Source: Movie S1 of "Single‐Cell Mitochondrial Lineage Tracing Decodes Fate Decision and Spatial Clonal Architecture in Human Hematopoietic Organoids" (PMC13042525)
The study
The authors grow blood-forming (hematopoietic) organoids from human pluripotent stem cells (M1 line) and use inserted barcodes, natural mitochondrial DNA variants and gene expression to follow which cell types arise from which cells.

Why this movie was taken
It accompanies experiments on the fate of PDGFRα+ cells, which the authors call mesenchymal progenitors. These cells were isolated by flow cytometry from wild-type organoids at Day 2 of differentiation, put in culture in StemDiff medium, and filmed overnight on a Nikon Ti2-E microscope. It is a single greyscale panel that looks like transmitted light; no fluorescent marker is visible in the first and last frames or described for the movie, so cell type can be judged only from appearance. No drug treatment is described. The frame interval, exact duration and time of filming after sorting are not stated, and no clock is visible in the first and last frames. Scale bar 100 µm.

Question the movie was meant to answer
How do sorted PDGFRα+ cells behave in culture over time, and does their appearance change?

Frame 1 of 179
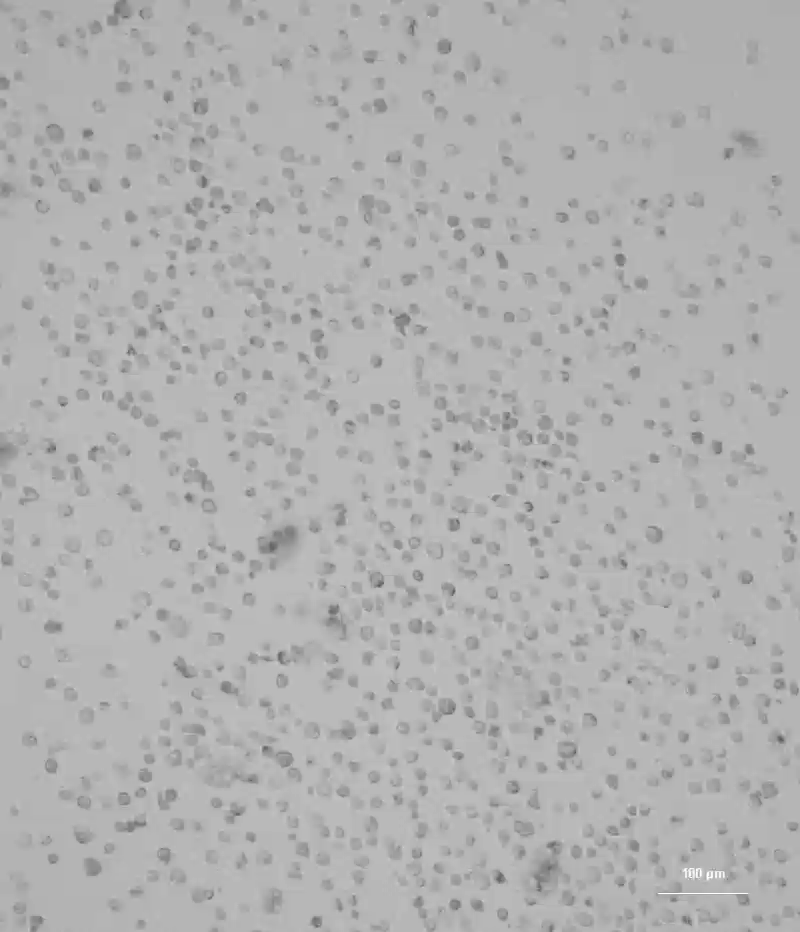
These are single cells sorted for surface PDGFRα from Day 2 hematopoietic organoids and replated in StemDiff medium. PDGFRα is a receptor tyrosine kinase for PDGF ligands; in differentiating pluripotent cultures it generally marks early mesoderm and its mesenchymal derivatives, and its signalling supports survival, proliferation and migration. Dissociation and sorting strip cells of neighbours and matrix, so cortical actomyosin tension rounds them up. To recover, such cells normally re-engage integrins with the substrate, or cadherins with each other, then rebuild actin protrusions. The experiment asks which course these progenitors take overnight: spreading and migrating as mesenchyme, aggregating, staying round, or dying. Without a lineage marker, a change of shape alone could not establish a change of fate.

At present the population is still in this detached-looking state. Hundreds of cells, mostly about 10–20 µm across, lie scattered and round, with no clear lamellipodia or elongated bodies, so firm adhesion has probably not begun or is very early. Most are separate; a few pairs and small clumps may be incomplete dissociation or early re-adhesion, and the blurred dark masses are probably aggregates or dead-cell debris above the focal plane. Viability cannot be judged from this frame alone.

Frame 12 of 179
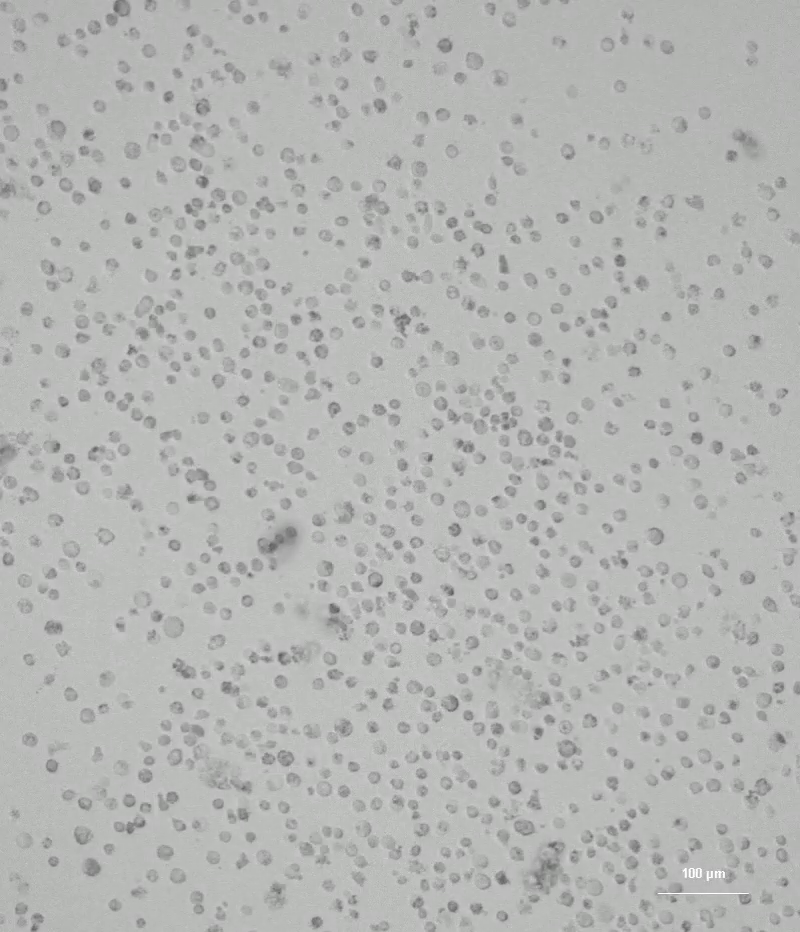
Nearly all the progenitors are still rounded and have not begun visible mesenchymal spreading. Most hold their positions, with a median shift of about 2 µm and no shared direction. They have therefore probably settled on the substrate, held by gravity or early weak integrin contacts, but without the strong adhesions and Rac/Arp2/3-driven lamellipodia needed for spreading and crawling. Such small shifts could be passive jostling or cortical activity, so they are not evidence of migration. Neighbours have not drawn together into new aggregates, so cadherin-based clustering is not evident either.

The sharper cell outlines come mainly from better image detail, not from flattening. That detail shows a mixed population. One pale cell in the upper middle of the field is a spindle about 30 µm long, the form expected of an attached mesenchymal cell, so a few cells may already be adherent. Well left of the dark mass, a large smooth cell has put out small bumps. In freshly dissociated human pluripotent cells, healthy unattached cells bleb in this way before they attach (PMC6414319), so rough outlines need not mean death. Other rough cells and ragged clumps may be dying cells and debris from sorting. The dark mass left of centre now resolves partly into several rounded cells, which favours an aggregate there.

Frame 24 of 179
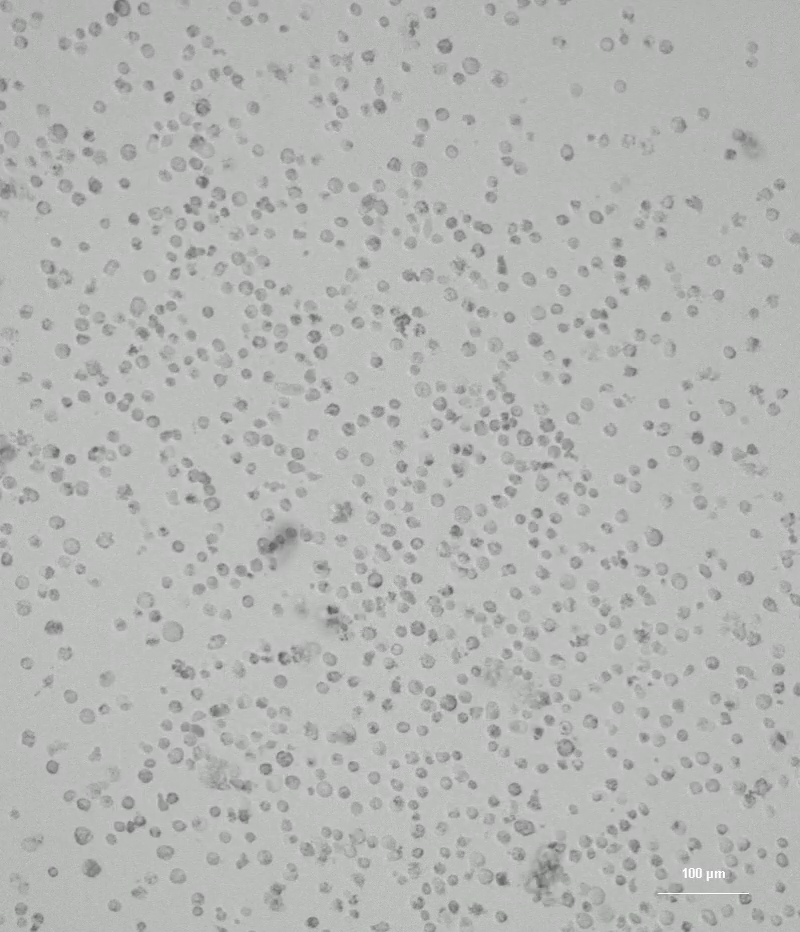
Most progenitors are still round and unspread, but individual cells have begun to remodel, in opposite directions. Well above the dark aggregate, a pale cell that was round at the start is now a thin, slightly curved body about 33 µm long. A thin, low-contrast, elongated shape is what adhesion and early spreading would produce, making this a candidate attached cell, although no lamellipodium can be resolved. The pale spindle nearby also keeps its shape.

Elsewhere cells are losing their cortex. Toward the right edge, a compact round cell has become a lobed granular cluster. Just below and beside the dark aggregate, a fairly smooth, round cell has become darker and ragged. Blebbing and fragmentation, as in apoptosis after dissociation, would explain both. In the lower part of the field, a large granular cell has become a low, irregular patch; this could be collapse, reversible blebbing or an early attempt at spreading.

A small dark cluster nearby has shifted by roughly 25 µm, whereas most neighbours moved about 2 µm. Such local displacement argues against bulk flow and suggests weak anchorage, but does not establish crawling. All these differences arrive together at the end of the interval, probably because the image sequence is updated in steps, so they give no reliable speed.

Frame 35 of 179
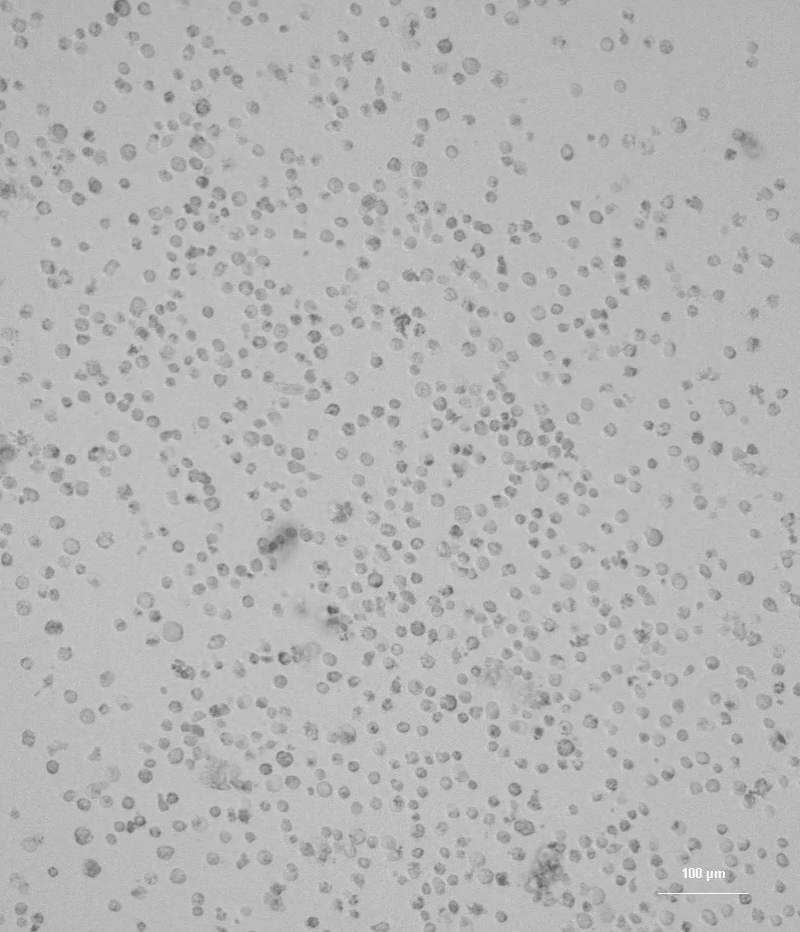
The progenitors have not visibly moved on from their rounded, weakly anchored state. Single cells, pairs and clumps keep the same neighbours and outlines, and I see no new lamellipodia, elongated bodies, divisions or cell–cell aggregation. The cell that darkened beside the aggregate is still ragged, and the low granular patch in the lower field has neither extended a leading edge nor broken up further, so its choice between collapse and early spreading remains open.

Even round, poorly attached cells usually show some jostling or cortical blebbing, so such complete stillness across the population is unlikely to be a real pause. More probably these frames largely repeat one recorded time point, in line with the stepwise updating noted earlier. The interval therefore says little about whether the cells are quiescent, slowly building integrin adhesions, or dying.

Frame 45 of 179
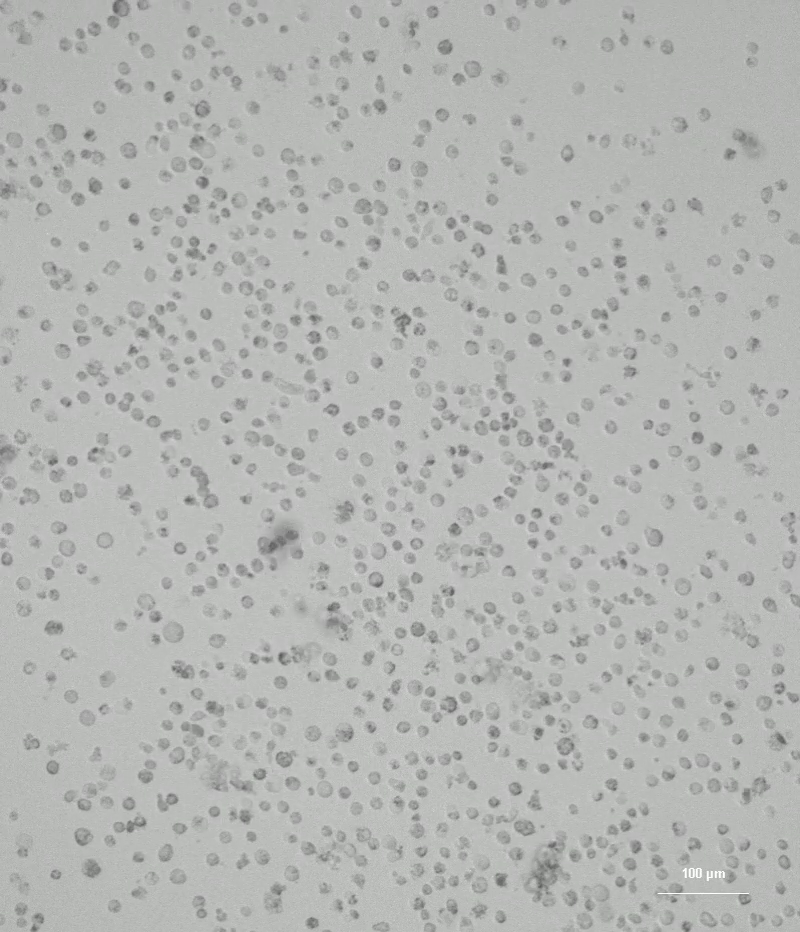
The progenitor population is diverging cell by cell: some cells are breaking up, some recover a smooth outline, and a very few elongate. Below and to the right of the dark aggregate left of centre, a few compact cells have become ragged and granular. Toward the right edge, the lobed cluster that had been an intact round cell is now branched, with rounded bodies around it. Apoptotic blebbing and fragmentation after sorting, driven by caspase-activated actomyosin contraction, probably explains these, and since the second began as a whole cell it is not sorting debris. Without a death marker, vigorous non-lethal blebbing remains possible for the first.

Shape loss is not one-way. Two irregular granular cells in the lower field have rounder outlines, and the large bumpy cell well left of the aggregate is smooth again. Bleb retraction by a reassembled, contractile cortex would do this, so these cells are probably alive.

The pale elongated cell above the aggregate has reached about 37 µm and is now slightly curved, which favours attachment. Farther right of the aggregate, a loose granular group now includes pale, ill-defined cells; it could be early re-adhesion, settling or a dying clump. Most cells remain round and nearly in place. These changes arrive together early and then hold, consistent with the stepwise updating.

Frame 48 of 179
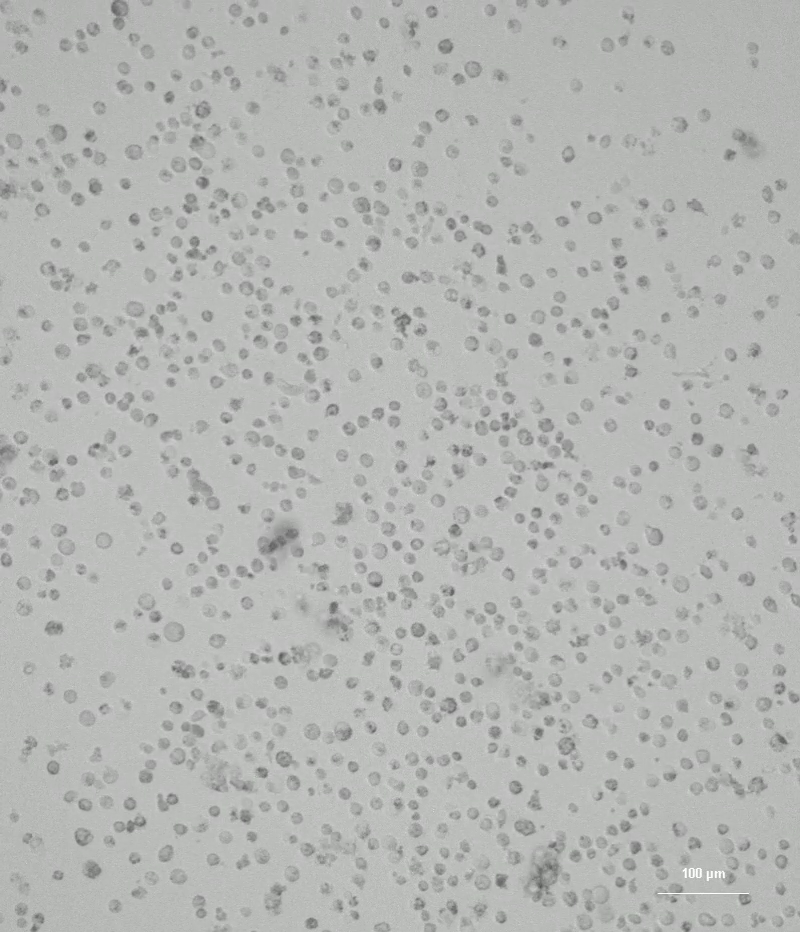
One progenitor near the right edge is probably coming apart by apoptosis. The branched patch there has been drawn into a thin, nearly straight process about 45 µm long, with several separate rounded bodies beside it. The same cell was round early on, then lobed, then branched, so an outgrowing leading edge is unlikely. In dying monocytes, thin strands extend as blebbing subsides and shed apoptotic bodies (PMC4490561); a similar process fits here, although a passively stretched remnant would look alike.

By contrast, a small angular cell farther up that side now has a short tapered tail, while its body stays whole. This could be an actin-driven protrusion or a membrane tether. The pale elongated cell above the dark aggregate remains thin and curved, and its right end now extends between two round neighbours.

A ragged clump to the aggregate's right has lost some of its knobbly outline, which suggests bleb retraction or compaction. A small cell just left of the aggregate has become star-like and blebbed, so recovery and deterioration coexist. Most neighbours remain round and nearly stationary; widespread mesenchymal spreading has not begun.

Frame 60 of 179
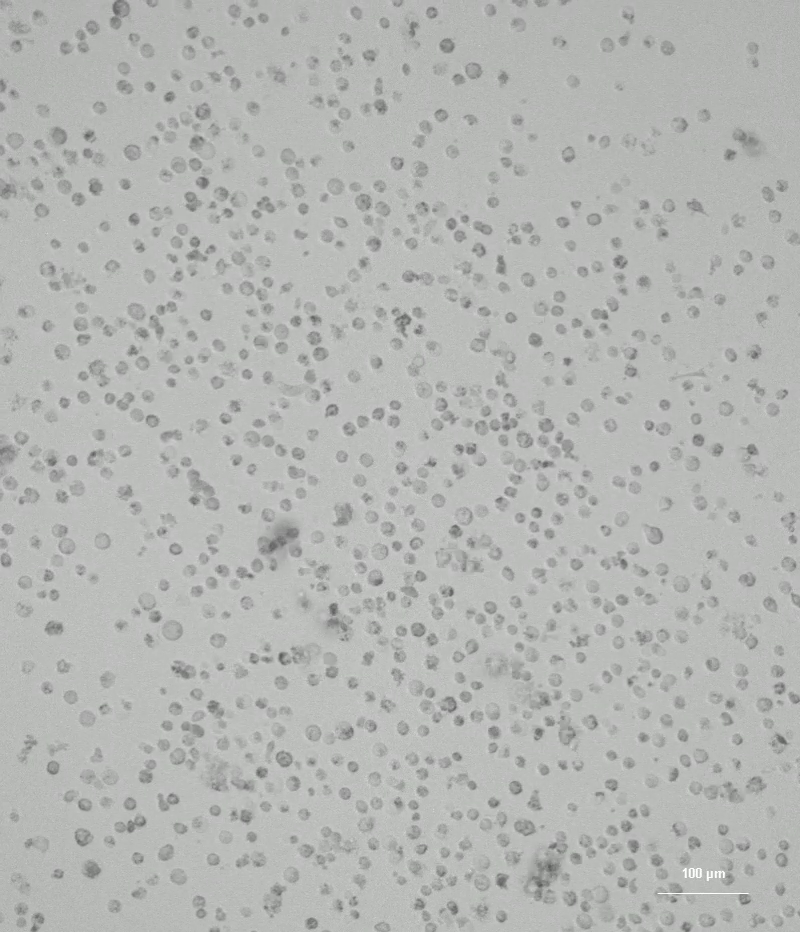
More progenitors are losing their smooth cortex, and another cell is breaking up. Left of the ragged clump near the centre, a cell that was smooth and round earlier and shrunken by the previous step is now a spread of granules. Near the upper left, a formerly round cell has likewise scattered into small bodies. Fragmentation of intact cells in this way is what apoptosis would produce. In the lower right, a large granular cell has gone from roughly circular to an irregular, drawn-out body, probably through strong blebbing or collapse, although contraction against a weak attachment could look similar.

The thin process toward the right edge keeps about the same length but is thinner in the middle, with detached bodies still around it, as a strand of a dying cell would be before it breaks. The short chain above and left of the dark aggregate has lost its beaded outline, with pale swellings on either side of a darker centre. Swelling or blistering would do this, so it is not evidence of cadherin contacts strengthening. The loose granular group right of the aggregate now contains pale, angular cells pressed together; this could be early contact or dying cells packing.

The small tailed cell's process is slightly longer. Most cells remain round and in place. The changes appear together at the end of the interval, again a stepwise update, so their true speed is unknown.

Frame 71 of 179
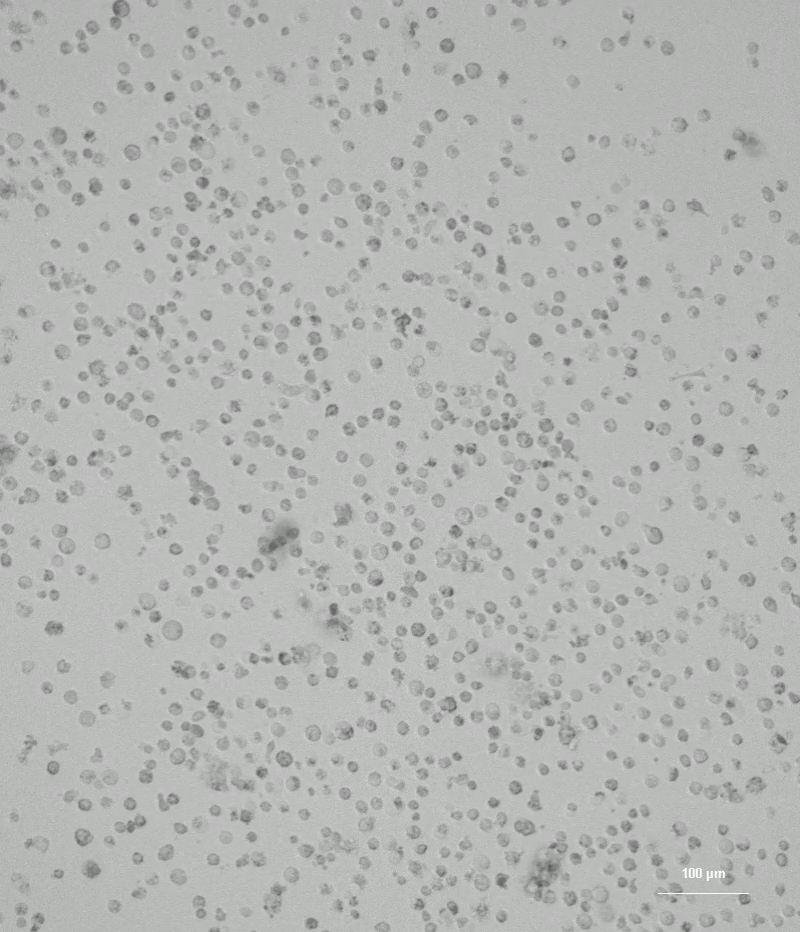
The progenitors show no visible change over this interval: most are still round and separate, with no new spreading, division, clustering or fragmentation that I can follow. The thin process toward the right edge keeps its length, the small tailed cell and the pale curved cell above the dark aggregate keep their shapes, the pale, angular cells right of the aggregate keep their contacts, and the scattered bodies of the broken-up cells have not dispersed further.

Persistence of these shapes does not mean that adhesions have stabilised or that blebbing has stopped. Even the rough, granular cells hold their outlines, whereas active blebs in other cell types usually grow and retract within a minute or two, so this is most likely one recorded time point held across the frames, as before. The interval therefore cannot separate early re-adhesion from slow death, and it adds nothing to the reading of cell fragmentation.

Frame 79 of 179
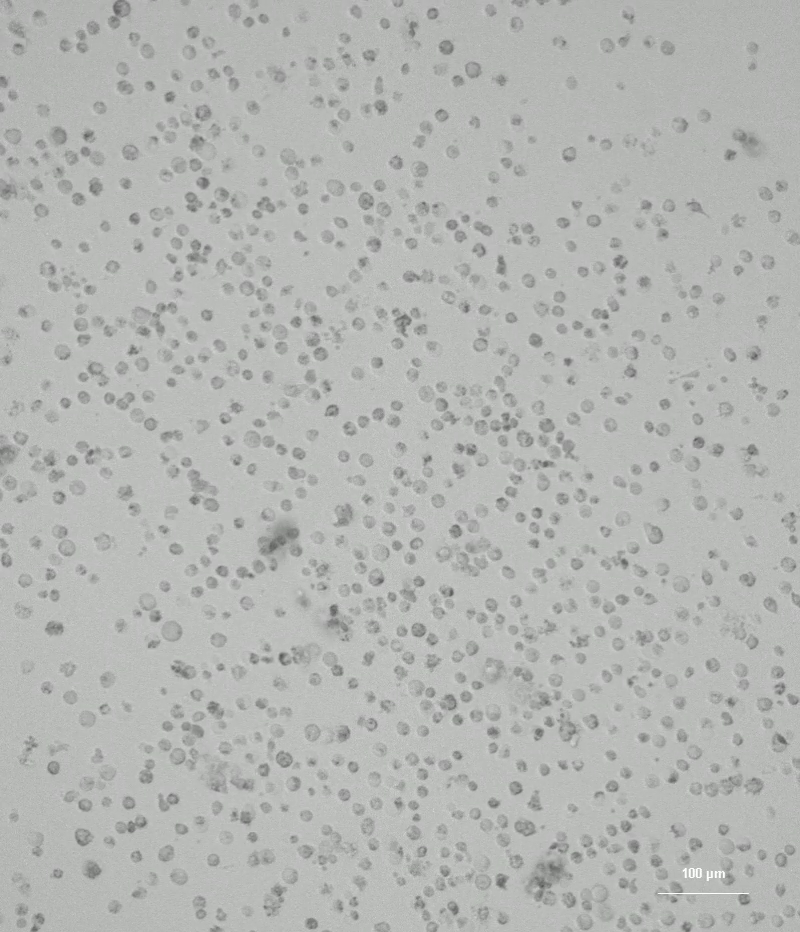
Visible breakup now outweighs spreading among the changing progenitors, while most stay round and unspread. Toward the left edge, a granular patch has separated into small, scattered bodies, and the granular remains of a cell left of the ragged clump near the centre have spread into about ten discrete pieces. That second cell was whole and round earlier, so apoptosis, in which caspases cut the cytoskeleton and activate ROCK to pinch off membrane-bound pieces, is a better explanation than dispersing sorting debris.

The thin process toward the right edge is now interrupted, with its far end split into beads, as expected of a dying cell's strand breaking into bodies.

Well left of the dark aggregate, the large round cell that blebbed and smoothed before is angular and lobed again. A second episode in a cell that has already recovered fits dynamic blebbing of a living, unattached cell better than death. The pale curved cell above the aggregate has shortened to about 30 µm, as retraction of a weakly held end would do. Right of the aggregate, some angular cells look rounder, so their contacts were probably not progressing to firm spreading.

These changes appear together at the start of the interval and then hold, so their true speed remains unknown.

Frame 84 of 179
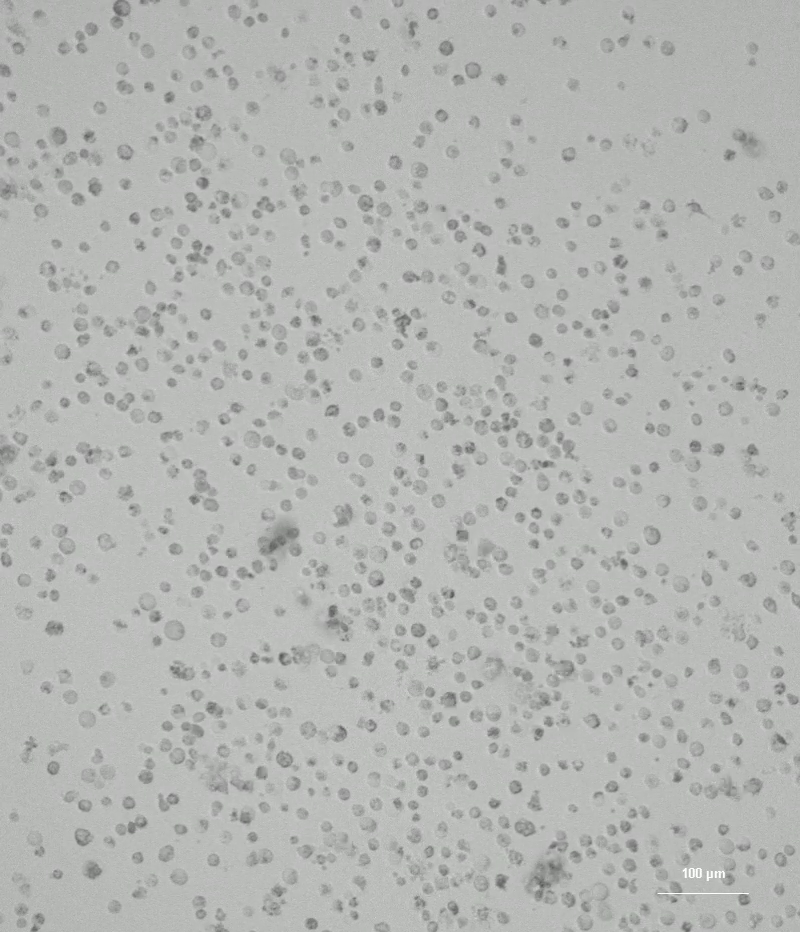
The progenitors remain mostly round and weakly held, with fragmentation and displacement still commoner than spreading. The beaded process toward the right edge has now broken into separate rounded bodies, completing the disassembly of a cell that was once whole.

Above it, the small angular cell bears a longer, hair-thin tail. The tail has lengthened a few micrometres at each recent update while the body stayed in place. Such stepwise outgrowth from a stationary, intact body fits an actin-driven protrusion better than a retraction fibre, which forms when the body moves away; no broad lamellipodium accompanies it. Other elongated cells go the opposite way: the pale spindle in the upper middle has become nearly round, and the curved cell above the dark aggregate is now compact, so their attachments were probably weak.

A ragged clump low and right of centre has gone from its place, and a similar one now lies about 65 µm away; if they are the same, it was probably loose and drifted, since nearby cells hardly moved. A small dark cell left of the aggregate has also moved about 30 µm. The pale, angular cells right of the aggregate have rearranged again, so firm contacts are unlikely.

The changes arrive together late in the interval, so they give no true speed.

